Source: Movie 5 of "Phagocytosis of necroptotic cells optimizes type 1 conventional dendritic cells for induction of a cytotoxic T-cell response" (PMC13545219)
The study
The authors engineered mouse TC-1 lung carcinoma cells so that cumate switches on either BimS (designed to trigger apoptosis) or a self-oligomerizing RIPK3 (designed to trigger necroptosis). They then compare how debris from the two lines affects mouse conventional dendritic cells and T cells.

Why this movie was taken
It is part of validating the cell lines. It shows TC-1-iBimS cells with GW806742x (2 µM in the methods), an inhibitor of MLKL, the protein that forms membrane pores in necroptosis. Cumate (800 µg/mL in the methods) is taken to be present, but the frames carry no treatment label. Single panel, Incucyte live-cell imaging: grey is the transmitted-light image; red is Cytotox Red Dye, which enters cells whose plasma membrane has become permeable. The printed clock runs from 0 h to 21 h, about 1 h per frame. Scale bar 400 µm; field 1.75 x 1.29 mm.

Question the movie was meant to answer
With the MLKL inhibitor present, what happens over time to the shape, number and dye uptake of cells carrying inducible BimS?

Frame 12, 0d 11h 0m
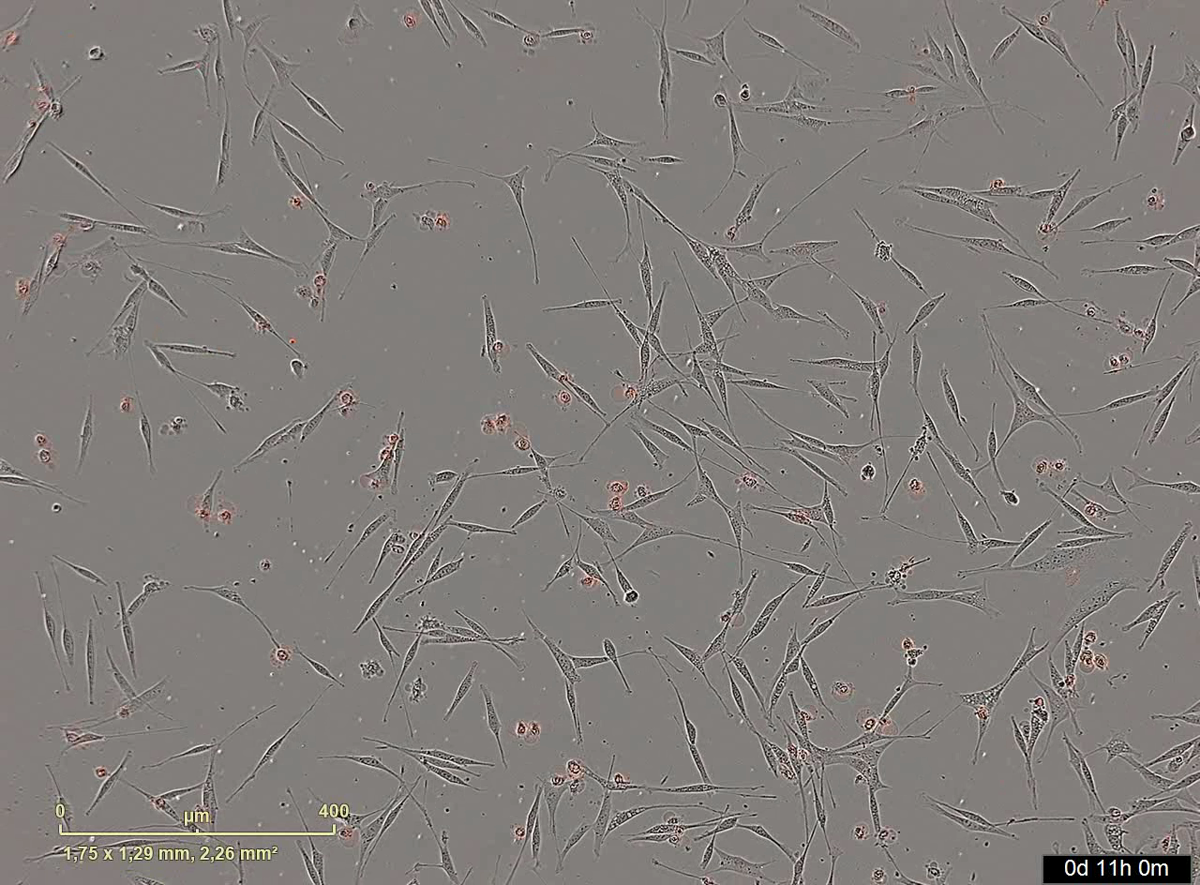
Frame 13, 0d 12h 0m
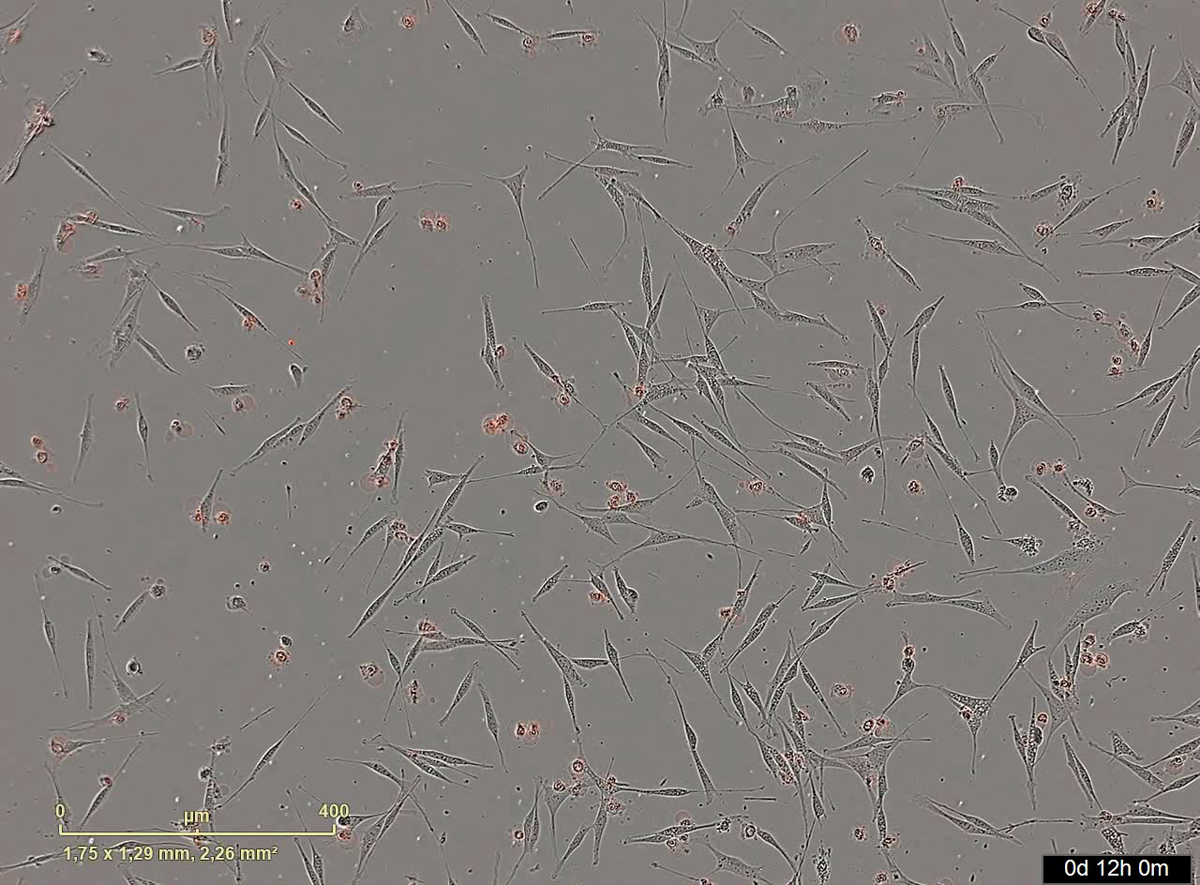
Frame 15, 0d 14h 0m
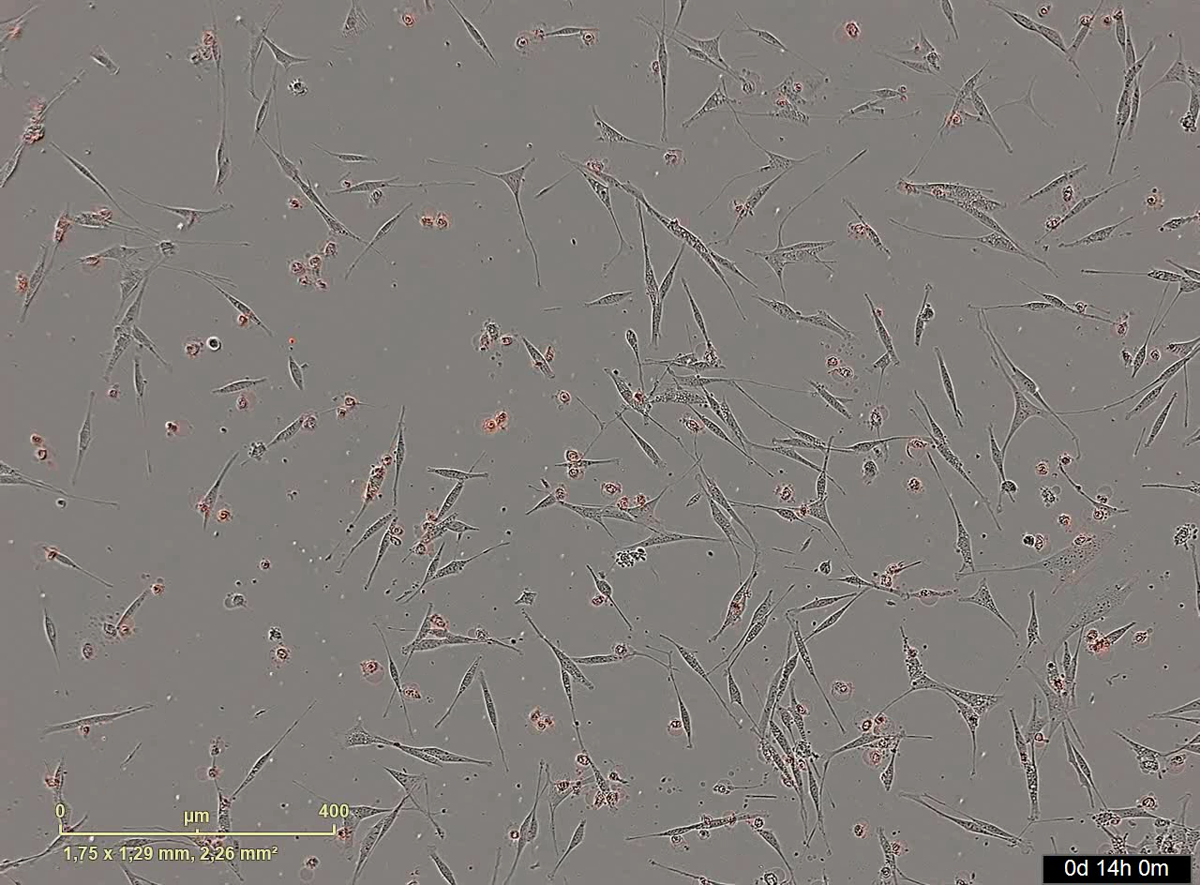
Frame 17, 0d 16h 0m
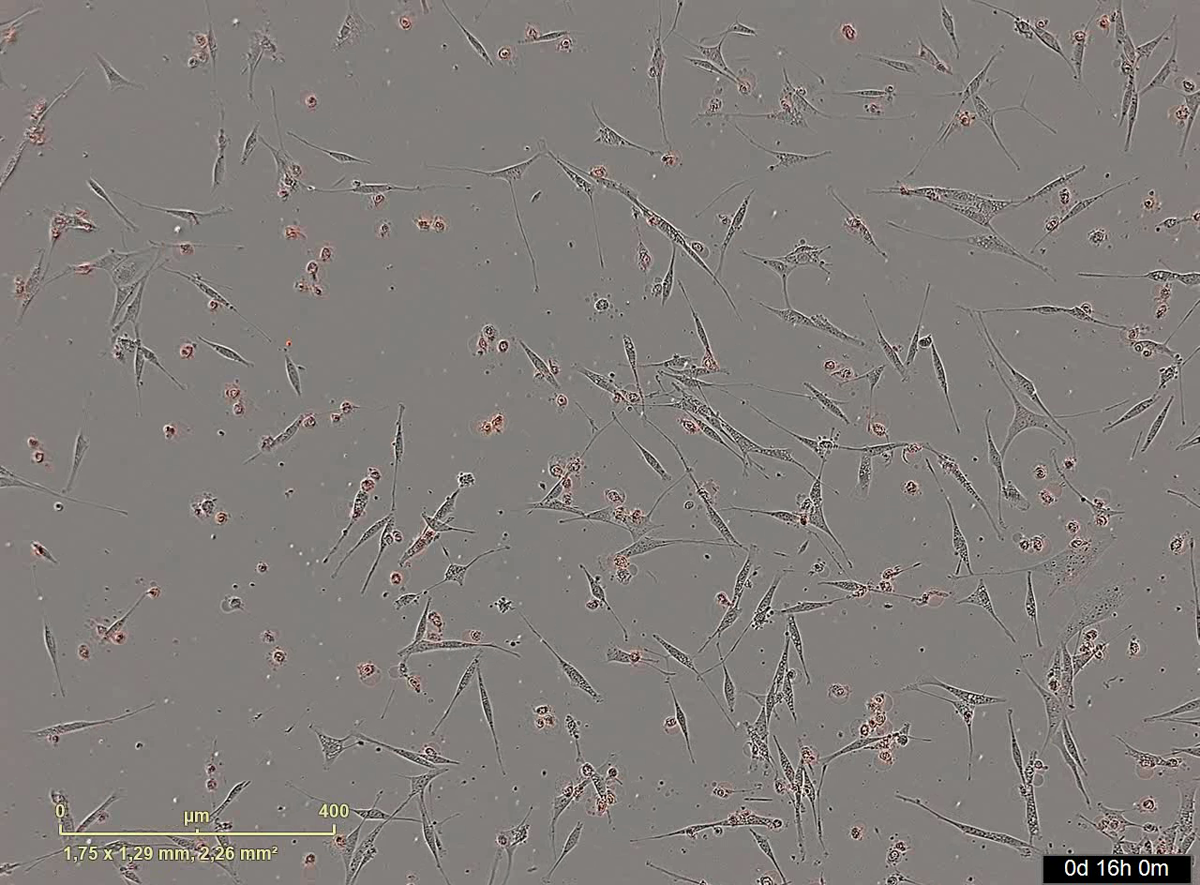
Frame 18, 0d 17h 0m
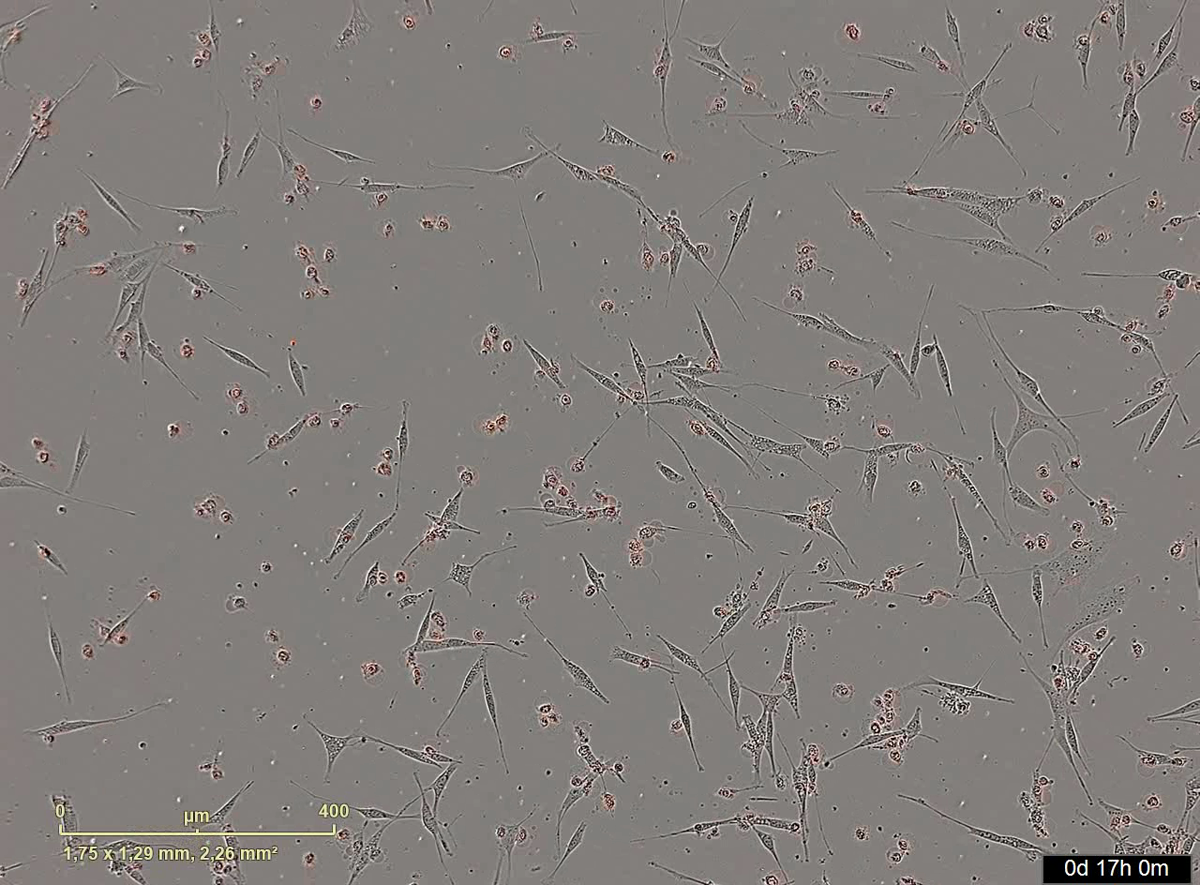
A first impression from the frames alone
A rough, rounded, dye-free cell holds for about 4 h, respreads, then apparently dies hours later. Seen: from about 10 h to 14 h one compact, rough cell stays in place and excludes Cytotox Red. It lengthens at 15-16 h and looks spread or spindle-like at 17 h. From 18 h a blebbed body, stained by 19 h, lies at that position. A second cell appears round and dye-free from about 4 h to 8 h, then seems flatter at 9 h. Neither gives two obvious daughters. Established: normal mitotic rounding usually lasts about an hour, and cells can recover from sublethal caspase activation (anastasis) or slip out of a prolonged mitotic arrest. Inference: these cells may have begun and reversed an apoptotic contraction, or been delayed in mitosis, before a second, lethal episode. GW806742x is a multi-kinase inhibitor, so a drug-caused mitotic delay is also possible. The notes report the respreading but not the length of the pause or the likely later death.

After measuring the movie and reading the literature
Necroptosis blocker may make cells fail division
In the two movies made with the necroptosis drug GW806742x, all 10 clearly readable rounding cells in a shuffled sample stayed round for hours and flattened back as one cell, while 11 of 12 in three movies without it split in two, which suggests (untested) that the drug blocks division rather than that cells recover from dying.

What could not be tested comes first: there is no movie of the drug alone, no chromatin or caspase marker, and one field per condition. Cause and mechanism below are therefore inference.

The reader picked out one cell that rounds up, excludes dye for about four hours, flattens again and then dies. It is there. The cell at 867,472 is a flat triangle until 9 h, a compact ball from 10 to 13 h, loosens at 14 h, is spread from 15 to 17 h, blebs at 18 h and takes up dye from 19 h. It is isolated and frame shifts are small, so a swap is unlikely. No second daughter appears. The weaker example at 920,589 is also real: round from 4 to 8 h, then a single flat cell.

The reader offered reversed apoptosis, mitotic delay or a drug effect. The paper's other movies help to separate these. In the iRIPK3 line with the same inhibitor, which carries no inducible BimS, balls lasting about 3 to 10 h flatten as one broad cell. In a shuffled sample scored with labels hidden, all 10 classed exits in the two drug movies were undivided (8 in iRIPK3, only 2 in iBimS), while 11 of 12 in the three movies without it divided (one double-counted division removed). Fisher p is about 3e-5, over cells, not wells. Against this: within the iBimS line alone p is about 0.08; 12 events were unclear, and the worst assignment would remove the contrast; up to four cells already round at 0 h in drug movies may have given pairs; blinding was partial.

The best reading is that GW806742x, directly or through another kinase, holds cells in a mitosis-like state and blocks division, with BimS killing them later. Anastasis cannot be excluded for this individual cell but is not needed.

The passages read, the supplement and Fig. S1 report only that the drug delays BimS death. The nearest paper opened, PMC7718893, treats GW806742X as an Aurora inhibitor and finds G2/M accumulation in K-562 cells; Aurora B inhibition makes cells return to interphase undivided (PMC11550316). The mechanism is thus of a known kind. What I did not find in print is undivided exit seen cell by cell at the dose used to block MLKL. A decisive test is H2B imaging every few minutes with drug alone, in cells with and without MLKL, beside a selective Aurora B inhibitor.

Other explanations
1. Reversed apoptosis (anastasis), the reader's first idea. For: BimS presumably induced and the main cell later dies. Against: same behaviour in iRIPK3+GW cells without inducible BimS; 0 of 3 classed exits in iBimS without inhibitor. Cannot be excluded for this individual cell; no caspase reporter. About 0.12.
2. Mitotic delay from BimS or cumate without the drug. Against: 6 of 7 classed exits in iBimS without GW divided. About 0.04.
3. MLKL or RIPK1 inhibition itself disturbing mitosis. For: RIPK1/caspase-8 loss gives chromosome alignment defects (PMC6375735, abstract only). Against: Q-VD-OPh, expected to block caspase-8, still shows division (3 of 4). A drug effect by another target, inside the 0.7; not separable here.
4. Plating, density, field or well differences, or poor attachment. For: GW fields look sparser, one field per condition, some balls last over 10 h. Against: many of these cells are spread before and after. About 0.1.
5. Different cells at the same place, or a drifting neighbour. Against: continuous isolated object in hourly frames. Below 0.05.

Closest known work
Nearest opened: PMC7718893 (passages). Same: GW806742X, G2/M accumulation in K-562 at 1 uM (16.2 to 37.5 percent), described as an Aurora A/B inhibitor. Differs: flow cytometry and gene expression, leukaemia cells, no single-cell mitosis, not MLKL work. Left as new: single-cell, live-image evidence suggesting undivided exit at 2 uM in adherent carcinoma cells used for necroptosis work.
PMC11550316 (passages): Aurora B inhibitor AZD2811, time-lapse of failed cytokinesis and return to interphase, HPV E6/E7 cells included. Same phenotype, different drug.
Not opened, search abstract only: PMC5833749 (Tozasertib blocks cytokinesis and RIPK1 necroptosis); PMC6375735 (RIPK1/caspase-8 in chromosome alignment); PMC3006339 (slippage versus death); PMC9942801 (survival after caspase activation).
PMC8976052: opened, no match for GW806742X.

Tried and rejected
Texture, red-blob and radial-contrast counts as a mitotic index: rejected, they also pick up spindle cells and debris. Template matching: the first version detected nothing, the smoothed version picked empty spots. A hand strip at 690,560 in the main movie was empty, not counted. One division counted twice in the first tally, now removed. BimS-specific reversal not favoured because the behaviour is commoner in iRIPK3+GW. The 12 unclear events were left unclassed rather than forced; with the worst assignment the contrast fades.

